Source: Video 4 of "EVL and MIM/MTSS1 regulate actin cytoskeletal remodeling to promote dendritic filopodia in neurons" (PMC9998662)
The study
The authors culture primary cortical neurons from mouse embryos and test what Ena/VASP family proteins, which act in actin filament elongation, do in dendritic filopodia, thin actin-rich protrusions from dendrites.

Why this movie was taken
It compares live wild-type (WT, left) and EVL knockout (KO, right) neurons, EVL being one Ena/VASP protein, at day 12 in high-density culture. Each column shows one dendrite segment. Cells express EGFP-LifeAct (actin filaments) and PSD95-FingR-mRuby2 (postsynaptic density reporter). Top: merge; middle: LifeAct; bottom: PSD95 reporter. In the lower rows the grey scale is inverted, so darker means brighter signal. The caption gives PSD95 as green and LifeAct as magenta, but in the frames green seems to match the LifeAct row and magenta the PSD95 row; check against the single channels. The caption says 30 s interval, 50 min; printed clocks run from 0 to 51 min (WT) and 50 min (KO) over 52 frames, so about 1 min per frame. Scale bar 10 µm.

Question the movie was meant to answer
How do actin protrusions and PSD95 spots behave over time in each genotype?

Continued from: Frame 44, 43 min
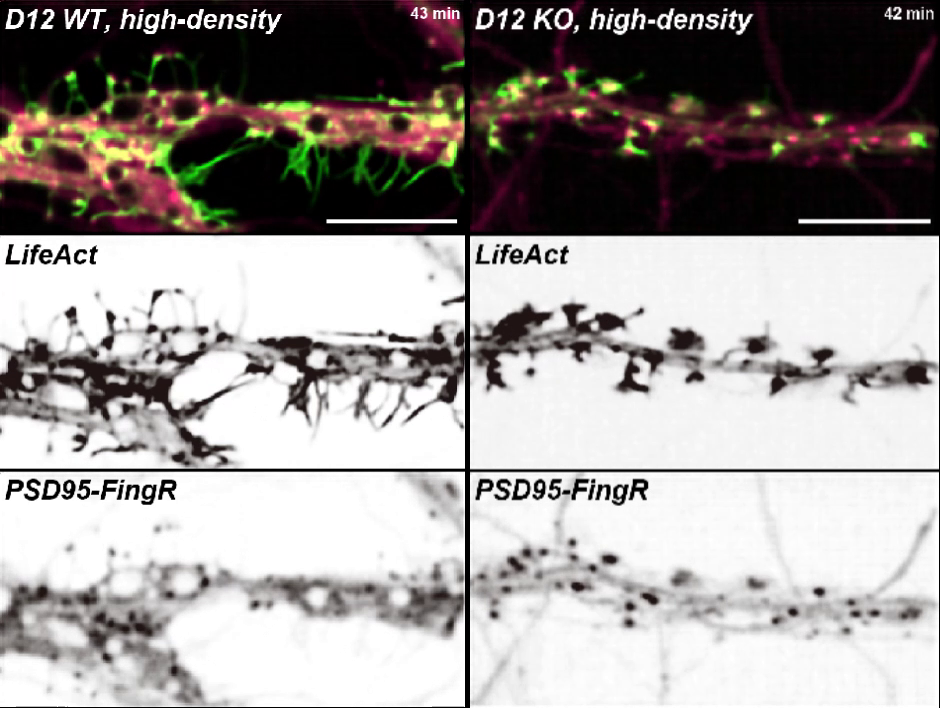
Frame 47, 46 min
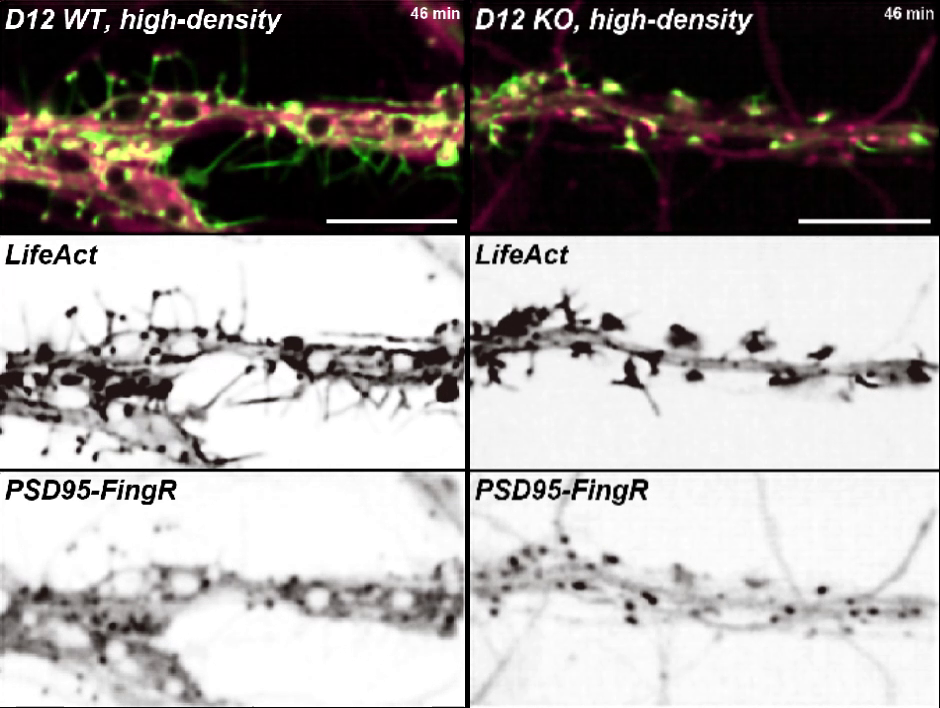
The WT dendrite converts its crowded distal filopodia into fewer, reoriented ones. A spike of about 3 µm already points along the shaft from the array at 44 min; the array then curves and gathers into a webbed actin patch by 45 min, and at 46 min leaves thin filopodia and one straight bundle, about 5-6 µm long, lying almost parallel to the shaft. Filaments probably rebundled and swung round, with fresh growth adding length. At the far end of the segment, a slanted filopodium persists to 45 min, then is lost, while the actin mass at its root stays compact. The side branch thickens at its tip at 45 min, then narrows to a fine spike. PSD95 follows none of these.

In the KO, a clump below the shaft starts a spike at 44 min that reaches about 2.5 µm by 45 min and still stands at 46 min, while its paired PSD95 spots stay at the base. The same clump made a spike of about 2 µm at 10-11 min. Filament elongation is therefore possible without EVL, perhaps through other Ena/VASP proteins or formins; melanoma cells lacking both capping protein and all Ena/VASP proteins still make filopodia, about 20% shorter than those lacking capping protein alone (PMC10047565). These KO outgrowths remain few and shorter than WT filopodia. Proximal clumps also become spikier.

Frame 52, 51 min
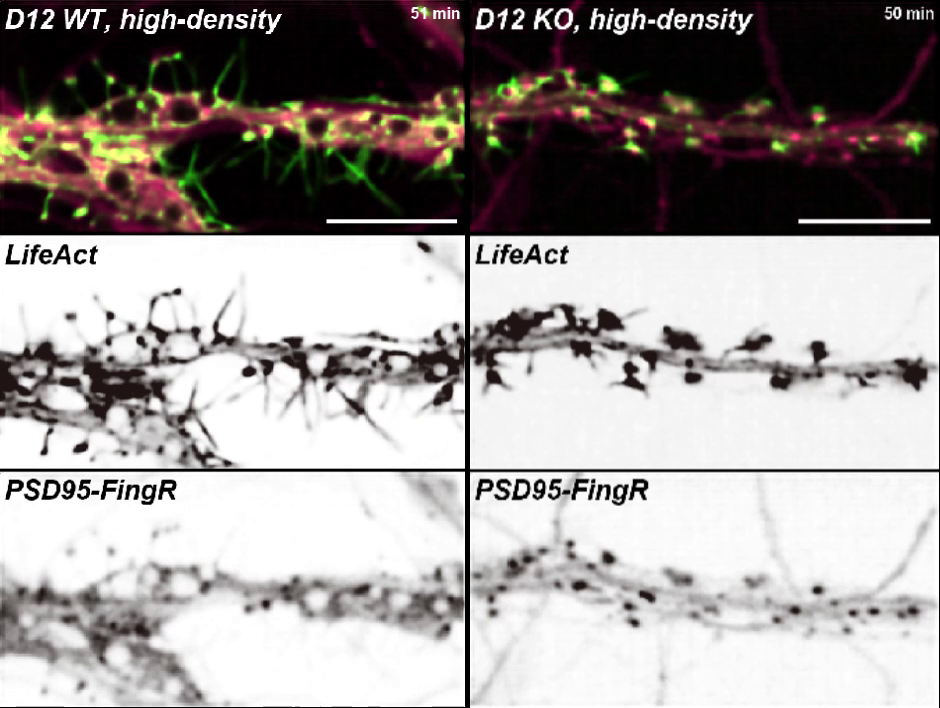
The WT dendrite ends the movie still building filopodia as fast as it loses them. The bundle lying parallel to the shaft thins at 47 min and is lost by 48, and finer filopodia fill the distal underside. By 50 min two become strongly LifeAct-positive spikes about 4-5 µm long. The one from the far-end actin mass is gone a minute later, while the other persists, with an actin-rich knot where filaments cross or branch. The strand across the branch angle loses its straight form, and its star-shaped knot sprouts spikes. On the upper side, the long-standing filopodium refills with actin at 50 min, and its partner elongates beside it to about 4-5 µm at 51 min, the two sharing an actin-rich base. PSD95 marks the established heads, not these spikes.

In the KO, the 2.5 µm spike shrinks to a faint stub of about 1 µm at 47 min and is essentially gone by 48, so its elongation was not sustained, but its paired PSD95 spots remain. A proximal clump puts out a flat spike at 47 and again at 49 min, then becomes angular. Over this movie, actin without EVL remains dynamic but mostly reshapes squat, PSD95-bearing protrusions, consistent with EVL favouring elongation. One segment per genotype cannot prove that.

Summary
Cortical dendrites build protrusions from elongating and branched actin, while PSD95 scaffolds mark postsynaptic sites. The WT dendrite kept slender filopodia throughout, by two modes. Some were made and cleared within minutes: one reached about 5 µm by 11 min, then hooked over and was gone by 18 min; another reached about 7 µm at 16 min and was lost by 20. Others kept their place for most of the movie and dimmed, refilled or lengthened. The fan's central filopodium gained about 1-2 µm at 39 min, then fell back to about 5 µm within a minute.

Actin-rich patches and filopodia repeatedly replaced each other, as in the spiky array of 43 min. Branched networks may seed or feed filament bundles, but Arp2/3 was not imaged. In a companion movie of the study, a WT dendrite kept and extended filopodia under the Arp2/3 inhibitor CK-666, so branching is probably not needed for all of them. PSD95 stayed with established headed protrusions and did not clearly enter the new filopodia.

The KO dendrite carried squat, often PSD95-bearing actin clumps from the start. They spread, compacted and put out occasional spikes of about 2-2.5 µm (10-11, 29 and 45-46 min), each gone or much reduced within a few minutes. Without EVL, actin therefore still assembles but rarely forms long protrusions here.

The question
The movie answers the question partly. WT protrusions are mostly long, changeable filopodia lacking clear PSD95, alongside persistent PSD95-bearing heads (0, 11, 25, 37 and 51 min). KO protrusions are mostly short, broad and PSD95-bearing at 0 min and still so at 51 min. With one fixed LifeAct threshold, tips more than 3 µm from the shaft averaged about 0.9 per 10 µm of dendrite edge per frame in WT and 0.03 in KO. Most PSD95 spots outlast the surrounding actin shapes in both genotypes. The pattern is consistent with EVL favouring elongation and restraining premature spine-like form, but one segment per genotype, differing in calibre and vacuolation, cannot establish cause. Another movie of the study points the same way: at day 11 its KO dendrite is stubby beside WT, whereas its day 7 and 9 KO dendrites still carry slender filopodia. No filopodium was seen maturing into a spine.

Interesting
1. In the KO, PSD95 beneath two neighbouring clumps weakens and becomes diffuse from about 32-34 min and stays so at 51 min, to roughly half its brightest signal under the second clump, while nearby control spots hold theirs. Bleaching is therefore excluded as the main cause. LifeAct edges of the same two clumps also soften, which favours these clumps moving out of focus, though the scaffold may disperse locally. Confidence is moderate for the change, low for its cause; z-stacks, PSD95 photobleaching recovery and a presynaptic marker would help.

2. In WT, an actin strand across the branch angle repeatedly frays and rebundles (straight at 11 and 37 min, curved at 25). The change is clear, but the cause is not. Reversible crosslinking or guidance by an unlabelled axon is possible; labelling fascin, membrane and axons could test this.

3. Some round voids in the WT shaft have LifeAct-rich rims (25 and 37 min). One beside the fan's root opens at about 21 min and widens from about 1 µm at 25 min to nearly 2 µm by the mid-40s. Voids may be macropinosomes, swollen endosomes or signs of stress; the rim could also be cytoplasm squeezed against the membrane. Confidence is high for the growing void, low for its identity. Dextran uptake, endosomal markers and viability measurements across many neurons would test this.

